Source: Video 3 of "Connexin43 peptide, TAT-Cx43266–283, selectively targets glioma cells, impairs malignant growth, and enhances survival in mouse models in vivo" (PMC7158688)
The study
The authors work with a cell-penetrating peptide, TAT-Cx43(266–283), made of a stretch of the gap junction protein connexin43 fused to the TAT carrier sequence and designed to inhibit the kinase c-Src. They test it on glioma cells, and also on healthy brain cells (neurons and astrocytes) in culture.

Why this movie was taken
It is one of three matching time-lapse movies of primary rat neurons: untreated (Movie 2), with TAT (Movie 3, this one) and with TAT-Cx43(266–283) (Movie 4). Here the cells were plated at 100,000 cells/cm2 and cultured with 50 µM TAT, the carrier sequence without the connexin43 part, so this is the carrier control. Single-panel phase-contrast greyscale view with black bars at the sides; no fluorescent marker. Filmed for 48 h; if the file covers all of it, its roughly 286 distinct images are about 10 min apart (our estimate). No clock or scale bar is visible in the first and last frames, and no scale is stated.

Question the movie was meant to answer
How do primary neurons in culture behave over 48 h in the presence of the TAT carrier alone, in their shape, neurites and movement?

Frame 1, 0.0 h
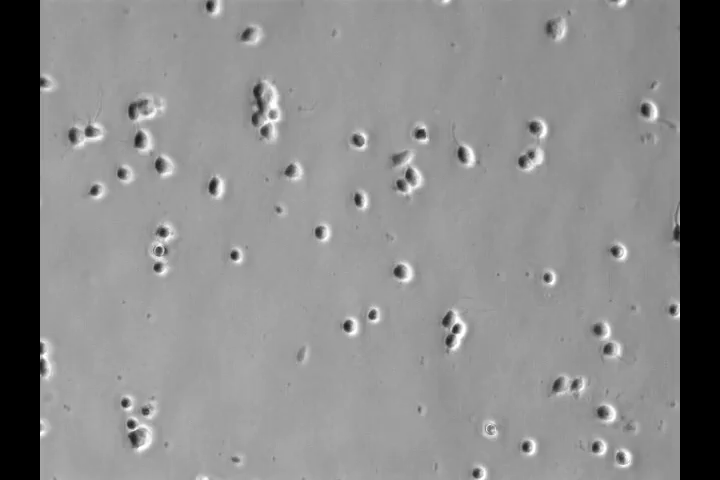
These are primary rat neurons, dissociated from the brain and seeded sparsely. Dissociation shears off axons and dendrites, so each neuron must attach and rebuild its polarity. In cultured neurons generally, actin-rich growth cones explore the substrate while microtubules advance behind them, producing several short neurites, one of which usually becomes the axon. Src-family kinases help link adhesion receptors to that cytoskeleton, which makes a c-Src inhibitor worth testing for harm to healthy neurons.

Here the cells receive only TAT, a short, positively charged, arginine-rich peptide that binds cell surfaces and enters by endocytosis or directly across the membrane. Without the connexin43 segment it should not inhibit c-Src, so this movie asks whether the carrier alone disturbs survival, outgrowth or movement.

At the start, the neurons are at an early stage of attachment and regrowth: most somata are compact, round or oval and phase-bright at their rims, single or in small clumps, with no resolvable processes. A few have already put out one thin neurite, such as an oval cell right of centre and one of a touching pair at the far left. Small fragments and a few ring-like bodies are probably debris or cells damaged by dissociation, but one frame cannot establish viability.

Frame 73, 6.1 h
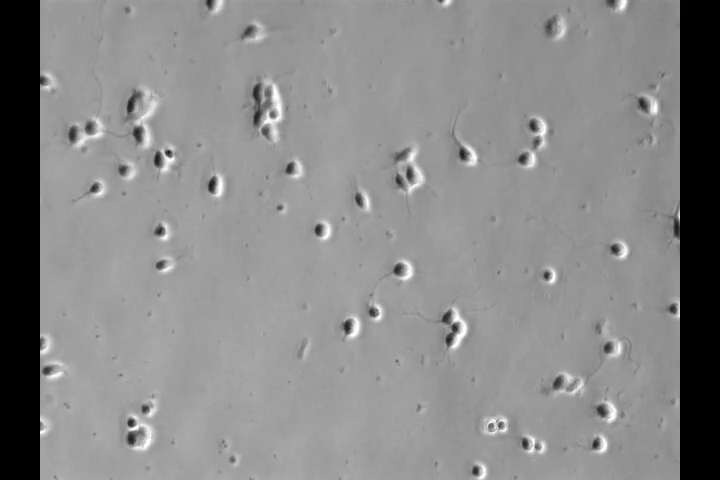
The neurons have moved from attachment into neurite outgrowth. Many somata that were bare now carry one or two thin processes, while most cell bodies stay almost in place, so the neurons are exploring with their neurites rather than migrating. One of the pair at the far left has extended its neurite several soma diameters, out of the field, and sent a second process to the neuron beside it within about three hours. A round central neuron started later and now reaches its smaller neighbour. This is contact only; synapses cannot be judged here. Growth probably depends on actin-driven growth cones, with microtubules consolidating the shaft behind them.

Progress is uneven: several neurons remain round. A few isolated cells have vanished, probably weakly attached ones washing loose, and one at the lower right has collapsed into a granular remnant, probably dying. TAT alone therefore does not block early outgrowth, though judging any slowing requires the untreated movie.

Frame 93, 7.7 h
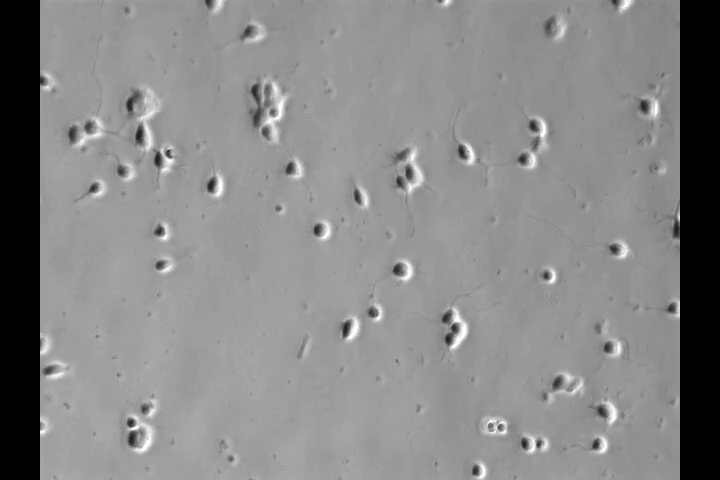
The neurons are now remodelling their neurites as well as lengthening them, extending some and withdrawing others while their somata hardly move. The central cluster's downward neurite grows by roughly a soma diameter. The oval neuron right of centre now shows a side branch on the thin process running toward its neighbour. The upper-right pair's short process becomes a long, thin neurite, and at lower right the round neuron's curled process pushes its tip slightly further out while becoming thinner. A process is also clearer on a neuron at the right field edge.

Other neurites lose ground. In the lower trio, a leftward process fades as another extends obliquely upward. The round lower-right neuron's process toward the adjacent pair, distinct until about 7.2 h, grows faint. The far-left neurite is no longer clear all the way to the field edge, though it may only have thinned or left focus.

Such give-and-take is typical of unpolarised neurons, where growth cones advance when actin protrusion and adhesion win and retract when contractility or microtubule loss dominates. Whether any neurite is becoming an axon is still unclear. Several neurons remain round and bare, so outgrowth is still asynchronous under TAT.

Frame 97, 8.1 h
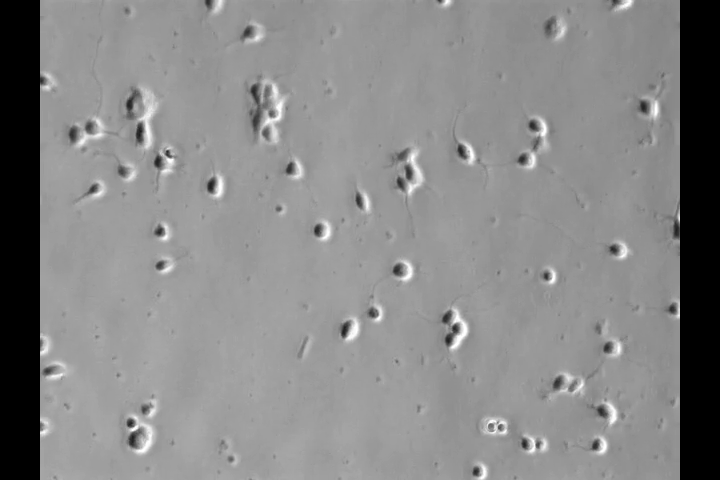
Neurite turnover continues, but few processes change length much within half an hour. The upper-right pair's neurite gains the most: its tip reaches a small body that was already lying on the substrate and joins it, so the swelling now at its end is probably captured debris rather than a growth cone alone. Below the large spread cell, the elongated neuron's trailing tip thins.

At lower right, the round neuron's process toward the adjacent pair is distinct again after fading, so it has recovered rather than newly grown. The curled process on its other side disappears next to the soma while its thin outer stretch stays visible. A true withdrawal would normally start at the tip, so this part has probably lifted out of focus. A neuron below the upper-left cluster keeps a teardrop shape, tapering into its single process.

Somata barely shift, and several remain bare. With TAT, neurites keep exploring, with no clear axon or new cell loss.

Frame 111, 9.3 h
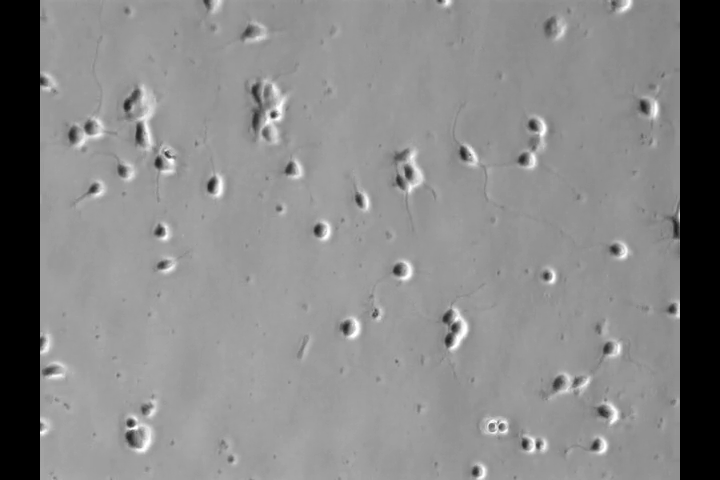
The neurons are still extending neurites, and two now appear to make a long-range contact. The oval neuron's side branch descends by about a soma diameter while the thin process from the round neuron at the right advances less toward it, and between about 9.0 and 9.2 h they form an apparently continuous path. Phase contrast cannot distinguish touching from adhesion or simple crossing.

Below the central round neuron, the small neighbour abruptly shrinks into a granular remnant at about 8.8 h, probably dying. The larger neuron's neurite persists up to it, so losing its partner has not triggered immediate withdrawal. Dissociation damage or TAT could contribute; the untreated movie is needed to judge.

In the lower-right pair, the smaller cell briefly stretches toward the neuron above, then shortens back, probably as pulling along its process competes with adhesion to its partner. The curled process nearby is visible again by about 8.4 h, so it had not been withdrawn. The upper-right pair's neurite pulls back by about a soma diameter, dragging the small body it had met, which suggests tension along the shaft. The neuron left of centre lengthens its upward process.

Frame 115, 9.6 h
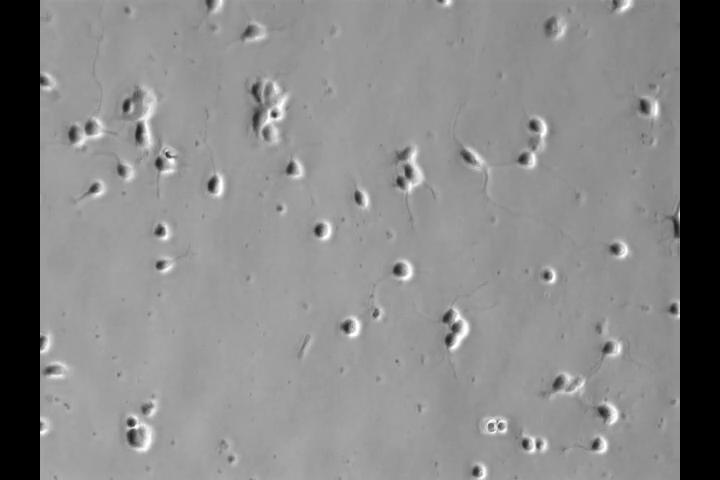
The neurons continue to turn over their neurites, and the clearest change is now in a cell body: the oval neuron right of centre elongates and shifts slightly toward its branched process, whose base thickens. Probably cytoplasm is moving into that process, or tension along it is pulling the soma; the path linking it to the right-hand neuron remains visible, so the contact has at least not broken. This small shift is not yet migration.

At lower right, the smaller cell of the touching pair is drawn back against its partner, continuing the earlier shortening, so adhesion to the partner appears to be winning over the pull from above.

On the left, one neuron's upward neurite advances, while the teardrop-shaped neuron's single process ends in a splayed tip, probably an exploring growth cone. The central cluster's downward neurite shortens slightly. Several neurons stay bare, and no new cell loss is evident with TAT.

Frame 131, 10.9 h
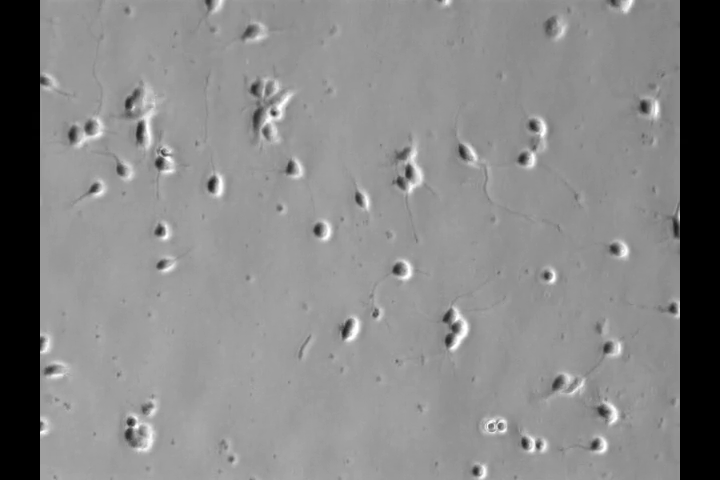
The neurons shift toward net outgrowth. The oval neuron's thickened branch advances by more than a soma diameter along the path already marked by the right-hand neuron's thin process, ending in a distinct leading tip, as its soma moves back from its earlier shift. Contact has probably guided the branch rather than stopped it; beyond the tip, the thinner link is faint. The neuron left of centre lengthens its upward process by about two soma diameters, while a neighbour to its right adds a leftward one by about 10.3 h. The central round neuron lengthens the short process opposite its main one, and neurons at both field edges extend inward. This is probably fresh actin-driven protrusion stabilised by microtubules; no neurite can yet be called an axon.

In the lower trio, processes lengthen to the upper right and an apparent one appears to the left as the downward one nearly disappears. The upper-right pair's long neurite spreads a ragged tip past the small body it had caught, so it is exploring again.

A round neuron below centre becomes bilobed by 9.9 h, then elongated without separating, so this is a shape change, not visible division. TAT still permits outgrowth.

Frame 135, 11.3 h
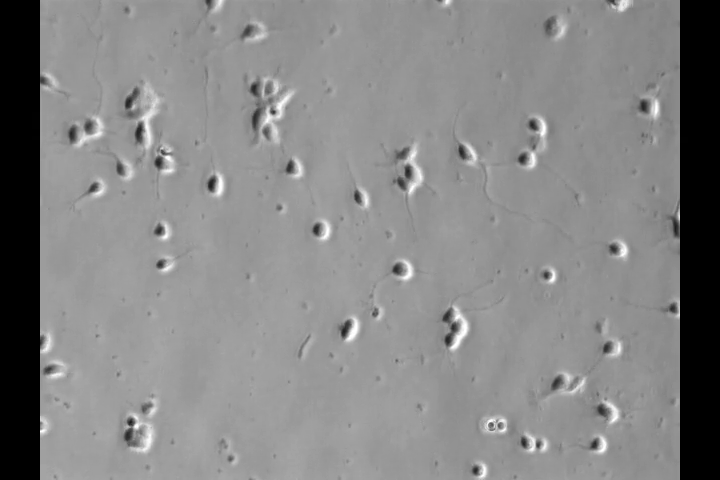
The neurons keep extending, and outgrowth is starting to bring separate cells within reach of each other. The long upward neurite of the neuron left of centre gains length and nearly meets a process descending from the neuron near the top. The neuron just below the upper cluster now has an apparent thin bridge to the cluster, though which cell made it is unclear. The oval neuron's branch advances further along the path toward the right-hand neuron and now nearly reaches it; actual adhesion cannot be judged.

Beneath the large spread cell, the elongated neuron regrows a process with a splayed tip at the end where it thinned earlier. The teardrop-shaped neuron's tip also splays, probably as its growth cone explores in new directions. The lower trio's rightward process becomes more distinct while a leftward one fades.

Somata barely move over about half an hour, and no new cell loss is evident. With TAT, neurite exploration continues, but bare neurons remain and no axon can be identified.

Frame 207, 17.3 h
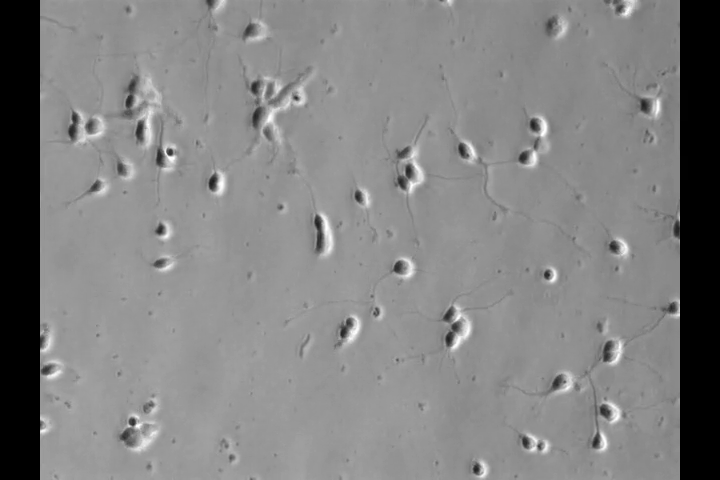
Some neurons now migrate as well as extend neurites, revising the earlier picture of nearly stationary somata. The neuron below the upper cluster touches the bare round neuron with its process by about 12 h, waits with its soma nearly still until 13.0 h, then covers several soma diameters along that path within three quarters of an hour and abuts it, trailing a thin process toward the cluster. The pair later elongates together without visibly fusing. A far-left neuron likewise moves down to the touching pair. This pause-and-jump pattern resembles the saltatory soma translocation of migrating neurons, where leading-process tension, actomyosin and dynein move the cell body (PMC7490296); probably the same here.

At lower right, the small cell travels to the neuron above by 14.3 h, returns almost to its old partner around 16 h, and is back by 17.3 h, so neither attachment holds it. The neuron below that group loses its leftward process and sends one upward to the group instead.

Outgrowth also builds apparent links: the upper cluster to the neuron below it on the left, the upper-right pair to the right-hand neuron, the central cluster toward the oval neuron's branch, and the lower-right group to the right-edge neuron. The central round neuron's neurite now runs well past its dead neighbour. TAT permits both migration and outgrowth, though a few neurons remain bare.

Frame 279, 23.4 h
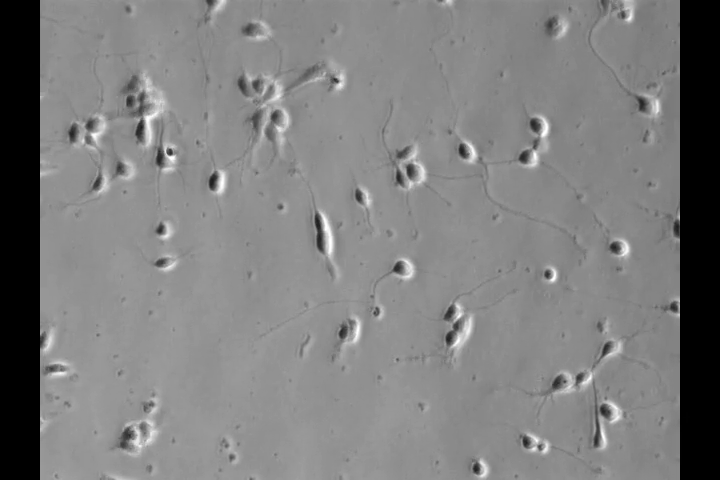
The neurons are joining separate cells into a sparse network, and a few still migrate. The far upper-right neuron grows a long process that meets the cells at the top edge, and the shaft is clearly thickened by 23.4 h. The upper-right pair's long neurite, already at the right-hand neuron, thickens too, while the oval neuron's upward neurite extends to the top edge. The thicker shafts probably reflect microtubule bundling. The central round neuron's longest neurite, still lengthening, is now a plausible axon, though no marker confirms it.

At lower right, the small soma keeps shuttling along the shared processes: it passes to the far side of the upper neuron by 19.9 h, reaches the neuron on its left by 20.9 h, goes back within half an hour, and is at the left neuron again by 23.4 h. Its rejoining was therefore temporary, and the processes act as a track rather than a fixed anchor. The elongated pair sends out a process from its free end. In the upper cluster, a broad process advances outward with a small dark-centred body at its tip; its breadth suggests a glial or precursor cell. TAT permits continuing maturation, with no clear new neuronal loss.

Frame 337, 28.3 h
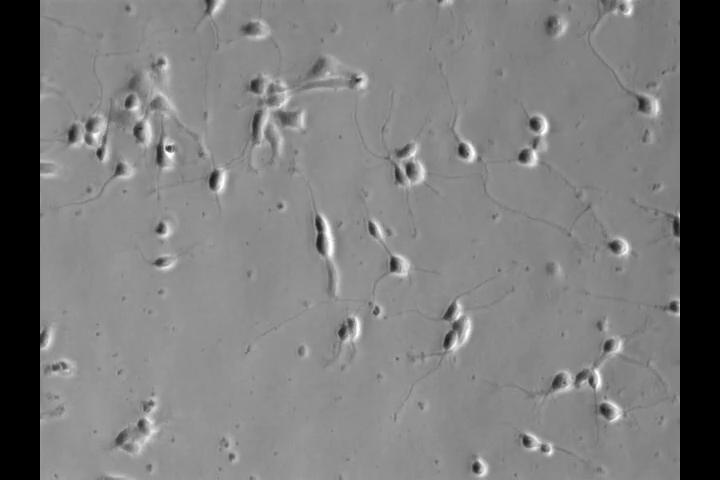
Neurons keep migrating along established processes while flatter cells spread beneath them, but two cells now appear to die. At lower right, a teardrop-shaped soma travels rapidly up its process between 24.3 and 25.0 h to join the small group, trailing a thin process behind. The small neuron above the central round one connects with it by 25.9 h, then shifts toward it. Both fit soma translocation, probably with actomyosin and microtubule motors pulling the body along an anchored process.

The central cluster grows a long new upward neurite, and the lower trio a long downward one. In the upper-left clump, a broad cell spreads and sends a thick process to the nearby neuron by 28.3 h; with the flattening cells of the upper cluster, this strengthens the idea of glia or precursors.

A bare round cell right of centre loses its phase contrast by 25.0 h, leaving a faint ghost, and a far-left cell turns granular. Whether TAT contributes requires the untreated movie; most neurons survive.

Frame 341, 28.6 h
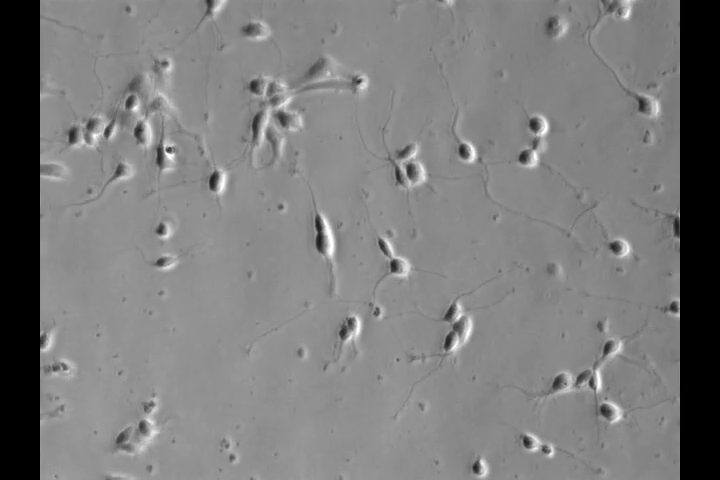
Two small neurons translocate their cell bodies along existing processes. The one above the central round neuron completes the approach noted earlier: its soma advances about one body length and now abuts the larger cell, leaving a long, thin process behind. On the far left, a slender neuron slides up its process toward the upper-left clump, also trailing a fine process. Probably actomyosin and microtubule motors draw the soma toward an anchored leading process, while the trailing one stays attached.

In the upper cluster, a broad cell first extends its flat edge, then draws it back and becomes more compact with a ruffled margin, as expected of lamellipodial actin protrusion giving way to contraction. That still suits a glial or precursor cell. The elongated pair's thick lower process narrows, perhaps as cytoplasm withdraws.

The lower trio's upper-right neurite lengthens, and one soma in the lower-right group stretches along its process. With TAT, outgrowth and migration continue, with no clear new cell loss.

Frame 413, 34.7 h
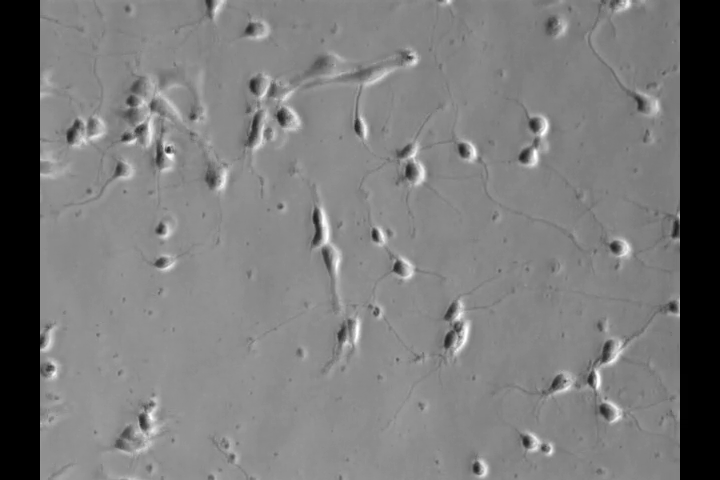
One cell of the elongated pair now divides, while neurons keep moving their cell bodies along neurites. The pair's lower cell withdraws its thick process and rounds up by about 29.5 h, resolves into two bodies at 29.6 h, and these respread end to end by about 30 h, leaving three cells where there were two. Rounding, splitting and respreading within about an hour fit mitosis, so this cell, which I had counted as a bare neuron, is more likely a glial or neural precursor. Small precursors in cortical culture are known to have been mistaken for neurons (PMC7986526).

The central cluster's upward neurite thickens and meets the broad process of the upper cluster by 33.7 h; within the next hour a small soma slides along it, leaving a thin trailing process. Contact probably anchors the leading process before the motors pull the soma.

The small neuron beside the central round one did not settle: it backs off several soma diameters by 30.8 h, still tethered, and the round neuron becomes drawn out toward it before it partly returns.

The central round neuron's candidate axon now appears to continue past its dead neighbour to near the lower trio. The neuron below the upper cluster turns broad and granular late, so it may be flattening or deteriorating. Under TAT, the network still grows and rearranges.

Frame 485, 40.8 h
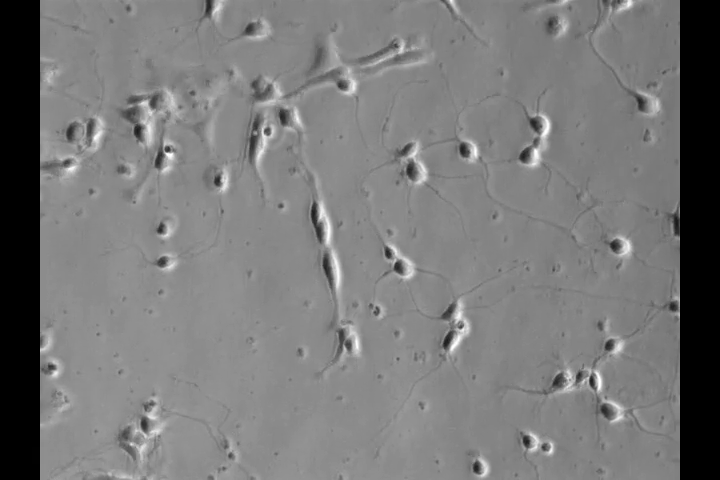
The neurons are closing more of the gaps in the network, while small somata still shuttle along existing processes and one established neuron dies. The soma that left the central cluster reaches the upper cluster's broad process by about 36.5 h and then stays there, trailing a long, fine neurite; the broad cell probably gives it better adhesion. The small neuron above the central round one again abuts it. At lower right, the shuttling soma runs out to the right-edge neuron by about 37 h, then returns from 39.5 h and joins the group near its left neuron.

On the left, the teardrop-shaped neuron loses its long process from about 39.7 h, rounds up, and is a small granular remnant by 40.3 h, so established neurons are now vulnerable too.

New contacts also form. The elongated group's upper process lengthens until it meets a neuron of the upper cluster by 40.8 h. The upper-right pair's neurite arches to the oval neuron, and the central round neuron's rightward neurite reaches the lower trio. Its candidate axon is no longer clear beyond the dead neighbour, weakening that identification.

Left of the upper cluster, a broad cell flattens into a thin sheet, again glia-like. The neuron below re-compacts, so its broadening was not lasting flattening; its health remains uncertain.

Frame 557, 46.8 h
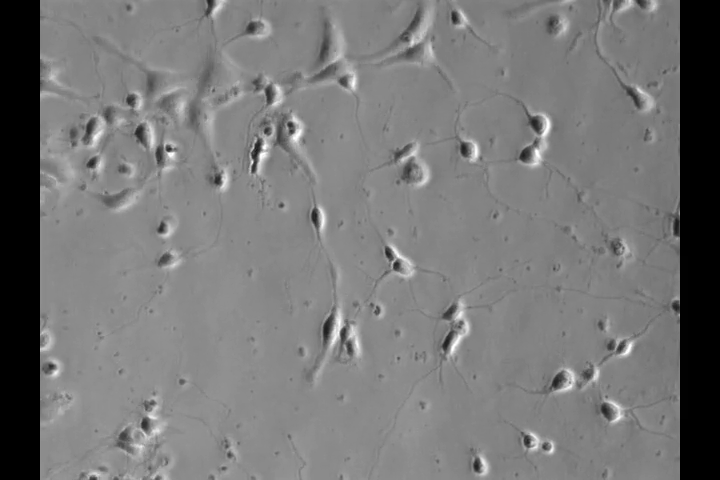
Neuron loss now becomes prominent while the broad cells keep spreading and probably divide. The upper-cluster neuron that had met the elongated group rounds up and fragments by about 41.1 h, so that contact was short-lived. The slender cell beside it keeps its shape until 46.4 h, then within a quarter of an hour collapses into a blebbed remnant with a beaded process, as expected of apoptosis. The right-hand neuron turns granular by 43.8 h, and the neurites around it later look beaded, which suggests cytoskeletal breakdown. One central-cluster neuron swells, pales and loses its rightward neurites, so it is probably failing too. At lower right, one soma rounds up by 46.5 h and turns granular, and the neuron above it shrinks by 46.8 h.

The three elongated cells separate: a broad, slender one travels up to the rounded remnant, the lower one travels down to the lower cell, and a compact soma between them puts out fine branches. At upper left, two flattened cells contract into compact bodies, each resolving into two parts that respread at about 42.0 and 45.4 h. These are probably divisions, though overlapping cells make them less certain. The central round neuron's leftward process approaches the lower elongated cells.

Much of the network survives. In the untreated movie neurons also turn granular after about 44 h, so this loss need not come from TAT and could reflect shared culture stress or poor trophic support.

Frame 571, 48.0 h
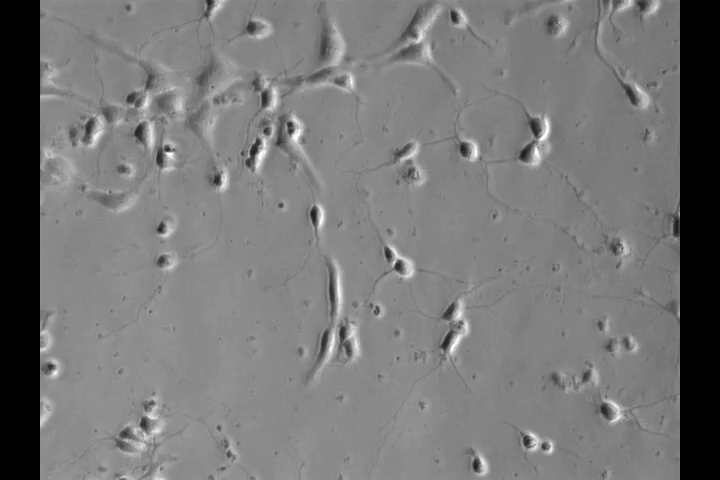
A proliferating cell divides again while more neurons die. The lowest elongated cell withdraws its processes and rounds up by about 47.6 h, two bodies part at 47.7 h, and they stretch end to end by 48.0 h. This repeats the sequence seen at 29.6 h, and the cell is the lower daughter from that division, so about 18 h separates the two. Rounding, cleavage and respreading fit mitosis, and a repeat in the same line makes two overlapping cells parting unlikely; this lineage is more likely glial or neural precursor than neuronal.

At lower right, the large neuron loses its processes by 47.2 h, swells, and abruptly becomes fragments by 47.7 h, suggesting membrane rupture. The shuttling soma rounds up, its track breaks, and it fades by 47.4 h, while the neuron at the right edge fails at about 47.5 h. The swollen central-cluster neuron collapses, confirming it was failing, and distal neurites near the right edge look more beaded.

Elsewhere, a small soma travels across the upper-left sheet to a neighbour, and the fine side branches of the compact neuron left between the elongated cells persist. After 48 h with TAT, outgrowth and migration continue among survivors; untreated neurons also die at this stage, so the loss cannot be assigned to TAT from this field.

